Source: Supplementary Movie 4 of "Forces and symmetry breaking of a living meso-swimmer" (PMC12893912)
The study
The authors hold single living Artemia larvae by suction on the tip of a thin L-shaped glass micropipette, whose bending measures swimming force, and film them with a high-speed camera. They compare tethered and free-swimming animals of different body lengths. At the stages studied, the secondary antennae are the swimming limbs.

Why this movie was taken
It shows the image analysis of a tethered animal. DeepLabCut, a neural-network tracking program, follows 8 body points, drawn as coloured dots: head, tail, and three points ("shoulder", "elbow", tip) on each of the two secondary antennae. The text does not list which colour is which point. Single-panel transmitted-light view, no fluorescence; the animal is in brine at the end of the bent glass pipette. Animals were caught by head or tail; here it appears to be the head, but the caption does not say. The age and body length of this animal are not stated. The printed clock runs from 0.00 to 1.02 s. Scale bar 500 µm.

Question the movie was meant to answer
How do the antennae, the rest of the body and the pipette move over time while the tethered animal swims?

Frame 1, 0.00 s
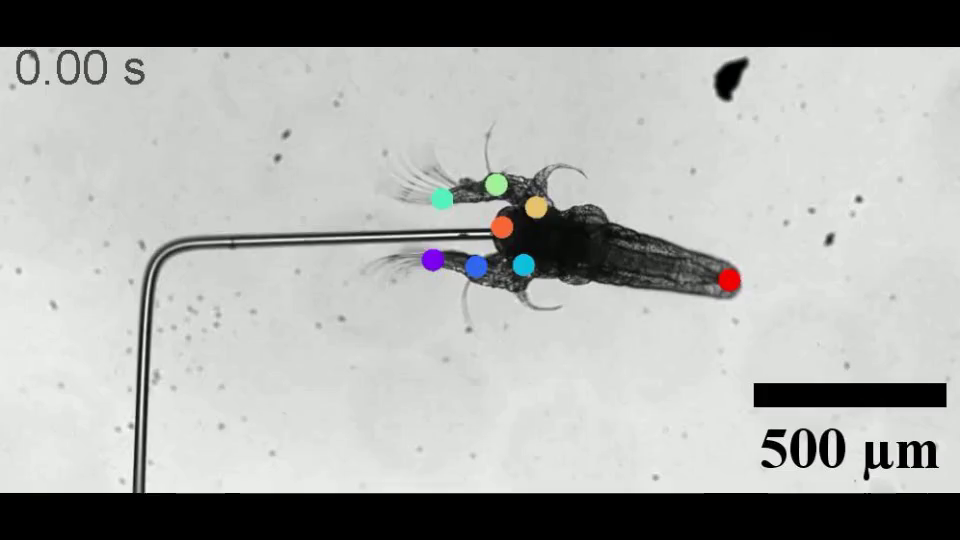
This is an Artemia larva held by the head, swimming with its paired second antennae. Muscles at the base and within each limb drive these jointed paddles, which end in long setae. In Artemia larvae generally, the antennae sweep tailward in a power stroke, with setae spread to increase drag, then return forward with limb and setae folded. At this size, viscosity and inertia both matter, so the net push depends on the difference between the two strokes. Here the head presses on the pipette instead of advancing, so the glass should bend with each beat; tracking head, tail and limb joints relates that force to posture.

The larva is about 650 µm long, with a slender trunk lacking obvious swimming legs, so the antennae should be its main swimming limbs. The paired bulges behind their bases are probably the mandibles; in related anostracan larvae these carry a segmented palp from hatching (PMC3716531). Both antennae now reach forward almost symmetrically, flanking the pipette, with setae extending beyond their tips. The curved spines at their bases, probably the naupliar feeding processes, point tailward. This suggests the forward end of the cycle, just before a power stroke, but one frame cannot show direction of motion or separate a turning point from a pause. The trunk lies slightly oblique to the pipette, which may simply reflect how it was caught.

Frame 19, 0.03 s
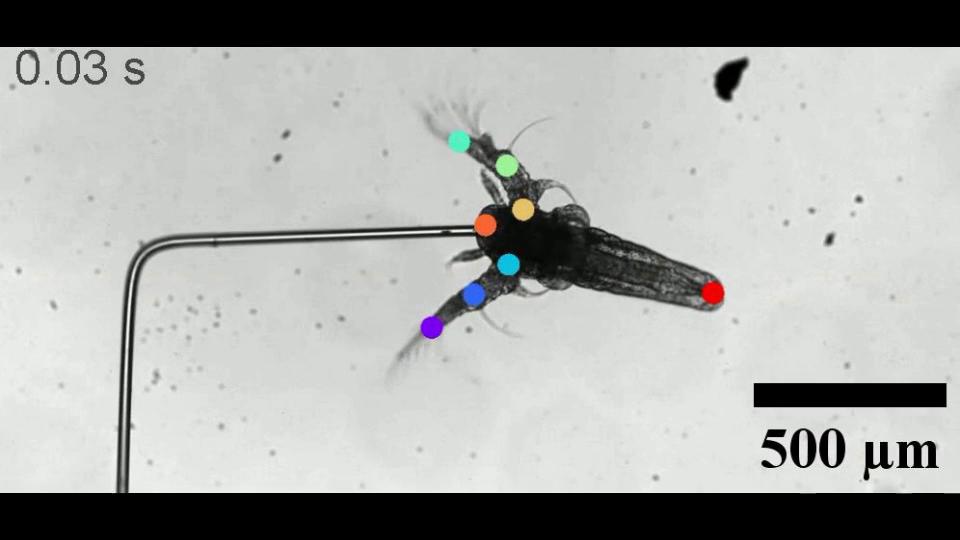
The larva has begun a power stroke, confirming that the forward reach was its starting posture. Muscles moving the antennal bases are probably doing most of the work: both limbs swing outward about 40° from their shoulders almost together, slowly at first and much faster in the second half, while staying fairly straight. The setae trail forward behind the moving tips, as water resistance would make them do. The slim appendages exposed beside the head, probably the first antennae, keep pointing forward and seem to take no part in the stroke.

The head advances about 45 µm and the pipette moves with it, as expected if tailward-driven water pushes the animal forward. This drift starts while the antennae have barely moved, so part of it may be the glass springing back from the preceding recovery stroke; the unloaded pipette position is unknown. The trunk also tilts 3–4° further from the pipette, suggesting a small turning moment about the held head.

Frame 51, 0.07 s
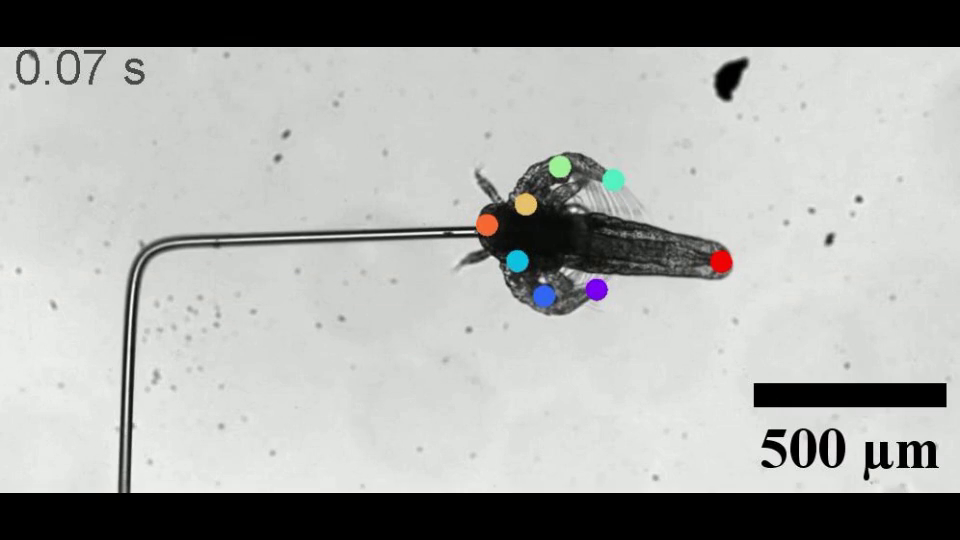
The larva completes most of its power stroke: both antennae sweep about 120° from shoulder to tip, passing broadside and ending folded tailward beside the trunk. The sweep is steady through the middle and slows late. The limbs bend progressively inward, probably by flexor contraction and water drag on the distal segments. From mid-stroke the setae no longer simply trail; they fan out on the tailward side, widening each limb into a paddle, probably because their bases resist folding in this direction.

A third limb pair joins in. From about 0.05 s each bulge behind the antennae unfolds outward into a short limb with setae, probably the mandibular palp, and stays spread. In copepod and barnacle larvae the mandibles also beat during swimming (PMC3480368, PMC7671147).

The head and pipette advance about 45 µm further, peaking near 0.05 s just after broadside, then recoil about 50 µm while the antennae are still closing. Thrust therefore probably falls as the limbs slow and align with the trunk, letting the bent glass push the animal back. The trunk swings back about 8° toward the pipette's line, mostly in this later phase, from unequal limb moments or rebound at the suction seal. The first antennae still point forward.

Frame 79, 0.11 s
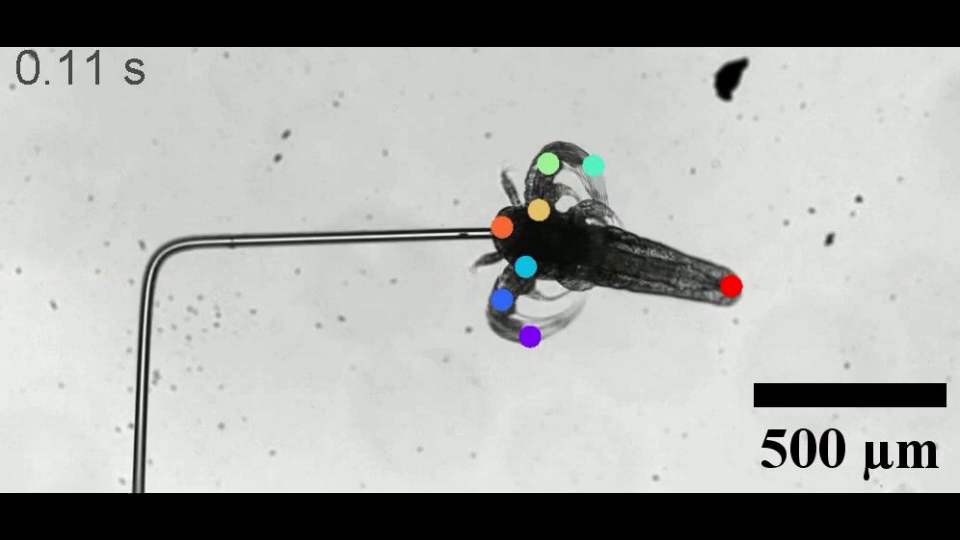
The larva ends its power stroke, pauses with the antennae folded, then begins recovery. The tips close slightly further before the limbs almost hold still for roughly 0.01–0.02 s. They then reopen slowly at first and fast at the end, probably as muscle drive passes from the tailward-pulling to the forward-pulling set. Recovery is proximal first: the elbows move forward while the tips lag, curling each limb, and the setae trail in a bundle toward the trunk instead of fanning. This should reduce drag and backward push.

The mandibular limbs sweep tailward and fold against the trunk at about 0.09–0.10 s, while the antennae are slow, so they beat out of phase with them.

The two sides are now out of step: one antenna has swung about 70° at its shoulder, the other about 35°, so their drive is not tightly locked.

The head recoils another 40 µm, mostly by 0.09 s, then nearly stops close to its position at 0.00 s until the antennae speed up. This fits a bent pipette relaxing as thrust ends, so the pause may lie close to the glass's unloaded position. The trunk tilts steadily away by about 5°, starting before the asymmetry, so unequal recovery alone cannot explain it.

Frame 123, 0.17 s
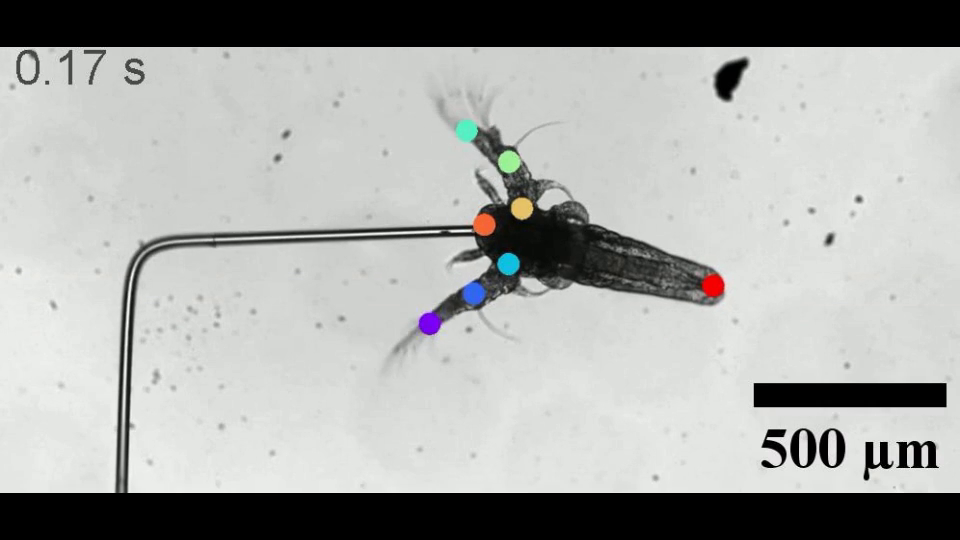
The larva finishes its recovery stroke, dwells briefly with its antennae forward, then starts a second power stroke. The lagging antenna catches up at its base: its tip is still curled outward when the other limb has straightened, but both lie alongside the pipette by 0.14 s. They hardly move until 0.15 s, then swing outward nearly together, about 40° each and accelerating. The drive is probably re-synchronised at this forward turn. The posture now resembles that at 0.03 s, giving a cycle of roughly 0.15 s, or 6.7 Hz.

The head slips back about 15 µm during rapid recovery, only a small part of the preceding forward excursion, consistent with low drag on curled limbs and trailing setae. It then advances about 60 µm. The first 15 µm or so comes as the antennae slow and stop, and merely returns the head to where it paused at 0.08–0.11 s, supporting the earlier suggestion of elastic springback. The rest accompanies the power stroke, with the pipette following. The trunk angle stays almost constant despite the uneven recovery, so that asymmetry produces little net turning here.

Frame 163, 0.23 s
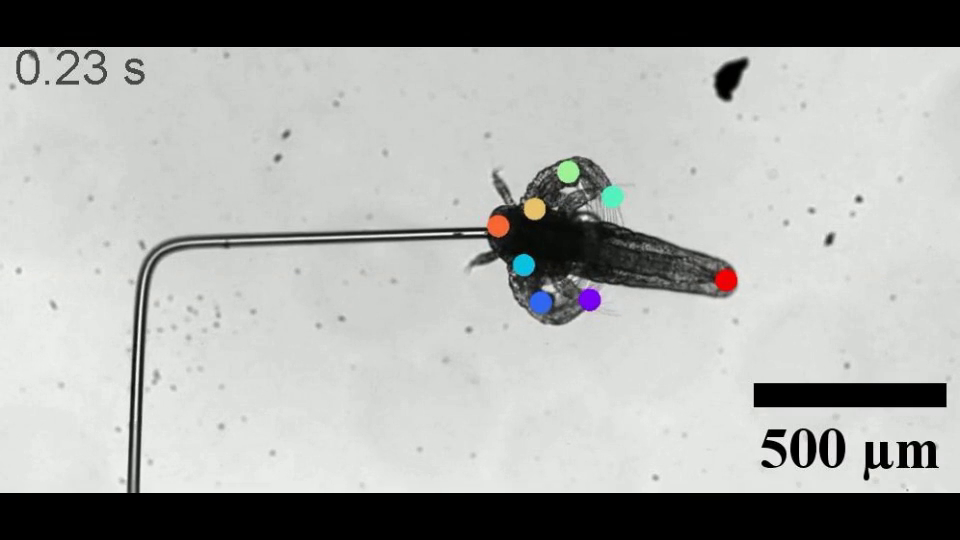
The larva completes its second power stroke, and the limb bases finish before the distal parts. Both antennae sweep about 115° tailward, fastest just before and after broadside. The shoulder-to-elbow sections nearly stop by about 0.20–0.21 s, while the parts beyond the elbow keep curling toward the trunk until 0.22 s; both limbs are then almost still. Elbow bending rises to about 70–75°, probably through distal flexor contraction, limb inertia or both. The tailward setae fan again and end directed toward the trunk. The mandibular limbs unfold near 0.19–0.20 s and stay spread, as in the first stroke.

The head and pipette advance another 45 µm, peak at 0.19–0.20 s just past broadside, then recoil about 80 µm. Recoil is under way while the tips still sweep, so this late curling evidently gives too little thrust to hold the glass bent. Peak advance recurs about 0.15 s after the last, supporting a beat near 6.7 Hz.

The trunk swings about 4° toward the pipette's line, then about 2° back, less than in the first stroke. Turning moments, or the give at the suction seal, therefore vary between beats even when the sweeps look similar.

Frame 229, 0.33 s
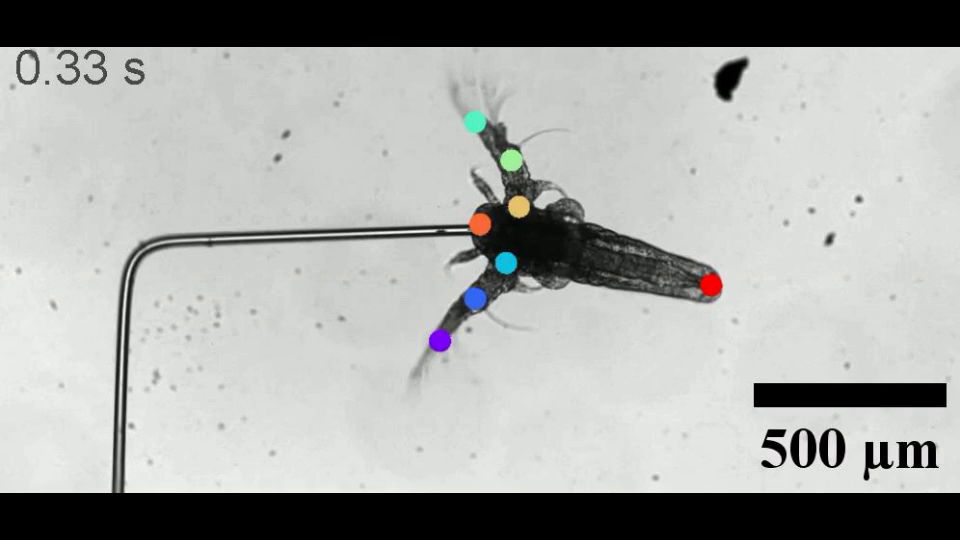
The larva completes a second recovery, turns forward and starts its third power stroke. Recovery again begins slowly and proximal first; the mandibular limbs fold at 0.24–0.25 s, before it speeds up. By 0.26 s one antenna has rotated about 65° at its shoulder, the other about 40°, with tips lagging and setae trailing in curved bundles. Both then whip forward within about 0.02–0.03 s. The late starter's base overtakes the other near 0.27 s and leads by about 10°, although its outer part stays curled outward longer; by 0.29 s both flank the pipette. The lead thus changes sides within one recovery, so side-to-side timing is loose here, and a forward turn probably restores it. The limbs open only slowly until 0.31 s, then swing a further 45–50°, roughly together. The forward turn comes about 0.15 s after the last, so the beat is unchanged.

The head slips back about 25 µm in recovery, then advances about 70 µm with the pipette. Roughly 25 µm of this precedes the fast outward swing, about matching the slip, so elastic rebound is plausible, though early thrust may contribute. The trunk sways by only about 3°.

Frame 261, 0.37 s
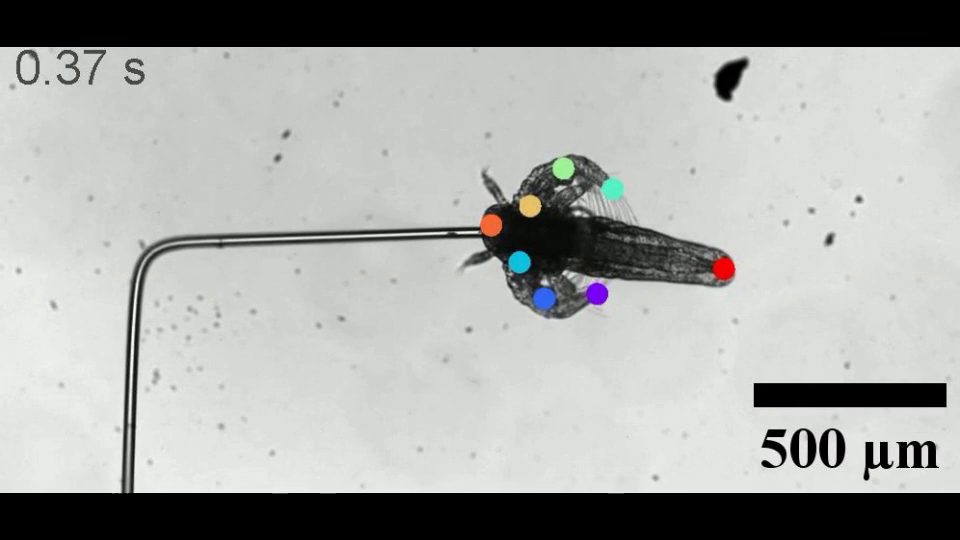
The larva completes most of its third power stroke and settles tailward. Both antennae sweep about 105–110°, fastest as they pass broadside around 0.34 s. The setae switch from trailing to a tailward fan here. Again the limb bases finish first: the shoulder-to-elbow parts nearly stop by about 0.36 s, while the outer parts keep curling until the elbows bend 60–70°. This repeats the second stroke, so proximal-first ending looks like a stable part of the pattern.

The mandibular limbs unfold again as the antennae pass broadside, about 0.34–0.35 s, and stay spread beneath them. The spines at the antennal bases swing inward toward them; this could help bring food to the mouth, but no captured particles are visible here.

Head and pipette advance about 30 µm to a peak near 0.34–0.35 s, then recoil about 60 µm while the outer limbs still curl. The three peaks so far lie about 0.15 s apart, so the beat is steady near 6.7 Hz. The trunk swings about 4° toward the pipette's line, mostly after broadside, as in the earlier strokes, so some of this sway is probably mechanical rather than steering.

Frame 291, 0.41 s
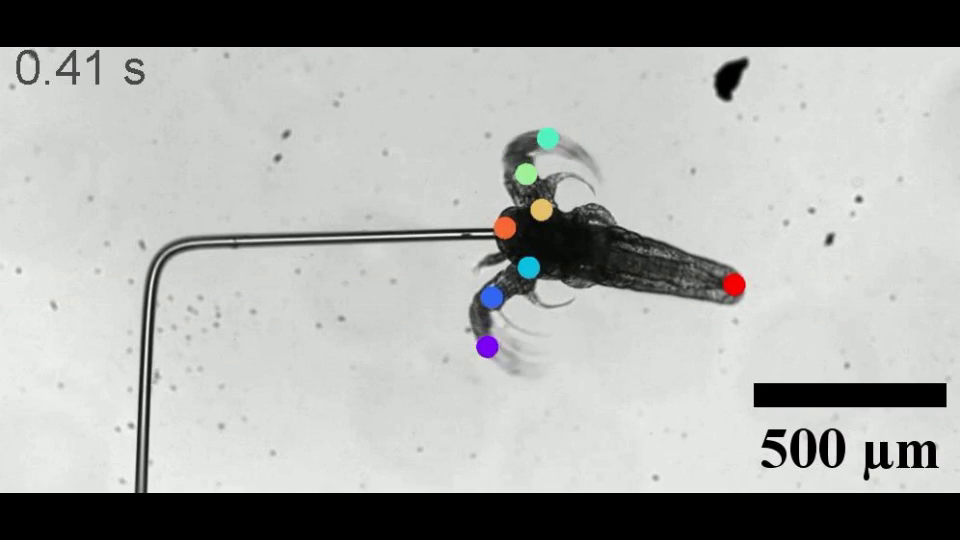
The larva starts its third recovery, again slowly, proximal first and with one side leading. The leading antenna has rotated about 45° at its shoulder just before 0.41 s, the other about 30°; the late starter then swings a further 40° within under 0.01 s, so both bases now stand at the same angle to the trunk. The elbows move forward while the tips lag, and the setae are drawn behind in curved bundles. The same side has started first three times, though its lead, about 10° here, was twice that in the first recovery. Loose side-to-side coupling early in recovery therefore looks habitual but variable.

The mandibular limbs sweep tailward and fold against the trunk around 0.39 s, after the antennae have stopped closing. This is the third such stroke at the same point of the beat, so they probably share its rhythm with a fixed delay.

The head and pipette recoil another 35 µm, more than half by 0.39 s, before fast recovery, supporting elastic relaxation. The trunk tilts about 4° away from the pipette's line, mostly by 0.40 s, then holds within about 1° during the fastest swing, so recovery asymmetry again turns it little.

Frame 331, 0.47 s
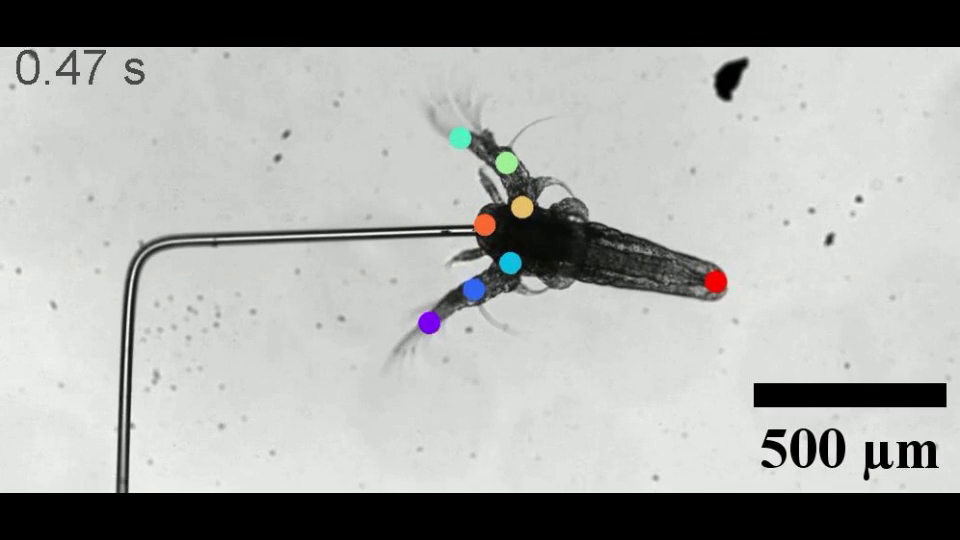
The larva completes its third recovery, turns forward and starts a fourth power stroke. The late-starting antenna overtakes at its base, leading by about 15° at 0.42 s, while its outer part is still curled outward beyond the elbow. Both flank the pipette by 0.43–0.44 s and their tips hardly move until 0.45 s. They then open about 40° together, so the forward turn again restores side-to-side timing. In one antenna the base starts opening by 0.44–0.45 s while its tip stays forward; basal muscles probably drive this stroke, with outer segments carried along. Forward turns still lie about 0.15 s apart, so the beat stays near 6.7 Hz.

The head slips only about 10 µm more, completing a backward excursion of nearly 20 µm begun before 0.41 s, then advances 60 µm with the pipette. About 20–25 µm precedes the tip swing, close to that whole excursion, so rebound of the backward-bent glass is plausible, though early thrust may contribute. The trunk swings about 3° toward the pipette's line by 0.43–0.44 s as the limbs finish recovery, then returns, so uneven recovery may turn it slightly this time.

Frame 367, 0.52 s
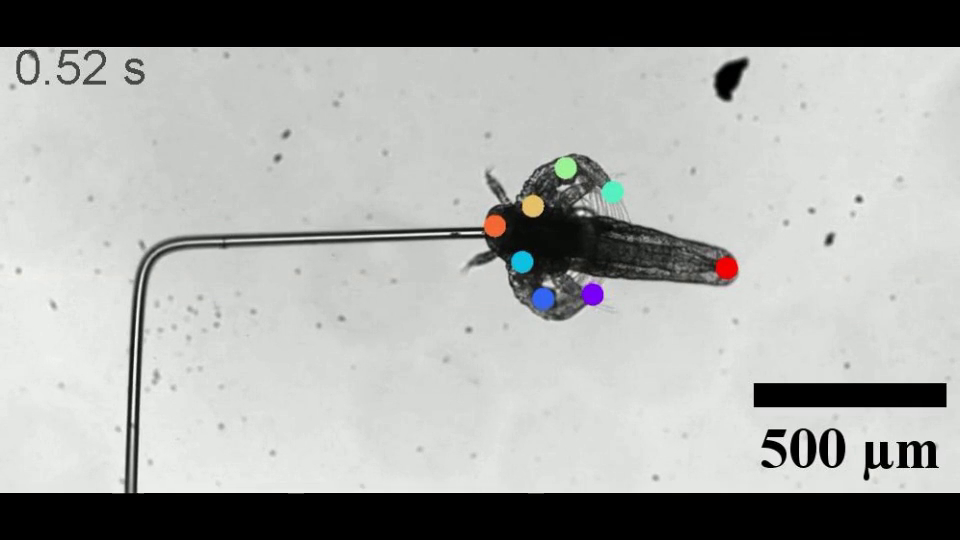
The larva drives its fourth power stroke to the tailward end. Both antennae sweep about 120° from shoulder to tip, fastest around broadside near 0.48–0.49 s. Their setae then fan tailward. The bases again nearly stop by 0.50–0.51 s while the outer parts curl, bending the elbows 65–75°.

The head and pipette advance about 40 µm, peak near 0.49 s, then recoil roughly 70 µm as the late curl loses thrust. This peak follows the last by about 0.15 s, so the beat stays near 6.7 Hz.

Relative to the trunk, one antenna's tip leads by about 15° and settles first; the other keeps closing for about 0.01 s more. The same side led by a similar amount in the earlier power strokes, so this looks like a standing asymmetry. The trunk meanwhile swings about 5° toward the later limb, the direction expected from its longer push, so unequal moments probably contribute alongside any rebound at the seal.

The mandibular limbs unfold outward by 0.50 s, as in every power stroke so far, opening while the antennae close.

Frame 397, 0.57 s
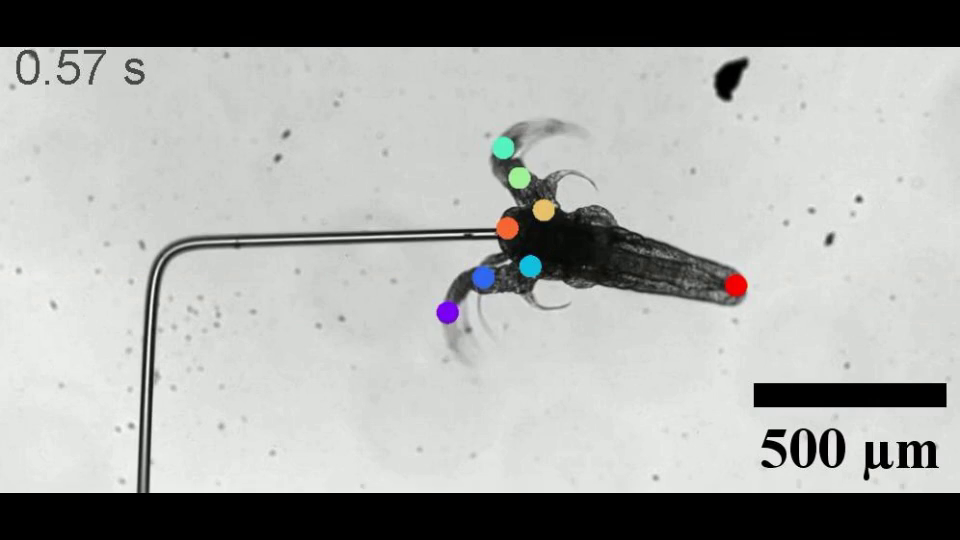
The larva begins its fourth recovery, and the antenna that finished its power stroke first now also opens first. Its base creeps forward by 0.53 s while the other barely moves until about 0.54 s. Both then whip forward; by 0.57 s they have rotated about 105° and 85°, tips lagging and setae trailing. The lead reaches about 20°, as large as in the first recovery. One side may simply run slightly ahead through this beat, from earlier motor drive or different limb loading.

The mandibular limbs, still spread at 0.52–0.53 s, sweep tailward and fold against the trunk by about 0.55 s, while the antennae are slow. Their stroke again follows the antennal one. Any thrust from them is small: head and pipette do not advance, but finish the first half of a 35 µm recoil by 0.54 s, almost pause until about 0.56 s, and then slip back as the antennae whip forward.

The trunk tilts about 5° toward the leading antenna by 0.55 s, mostly before the fast swing, then holds nearly steady, so elastic rebound remains plausible.

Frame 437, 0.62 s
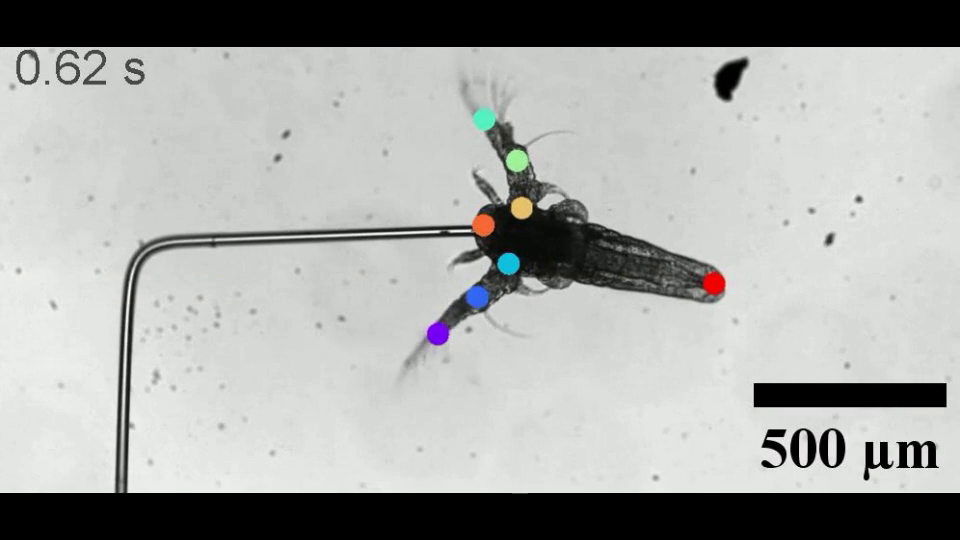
The larva finishes its fourth recovery, turns forward and begins a fifth power stroke. The laggard's outer part is still curled outward at 0.58 s, with setae pointing sideways, but within about 0.01 s it straightens and both limbs flank the pipette. They hold there until about 0.60 s, then open slowly and accelerate, sweeping 50–60° by 0.62 s with setae trailing forward. Measured from the trunk, both sides open almost equally, so the forward turn again restores their timing. It comes about 0.15 s after the last, the same interval as in every beat so far, near 6.7 Hz.

The head hardly slips back during this last part of recovery, then advances about 60 µm with the pipette. Some 15–20 µm comes while the antennae are still closing slightly, so early thrust is unlikely to explain it; glass pulled back during recovery is probably relaxing. The rest accompanies the power stroke.

The trunk angle stays within about 1°, consistent with balanced limb moments, and the mandibular limbs remain folded.

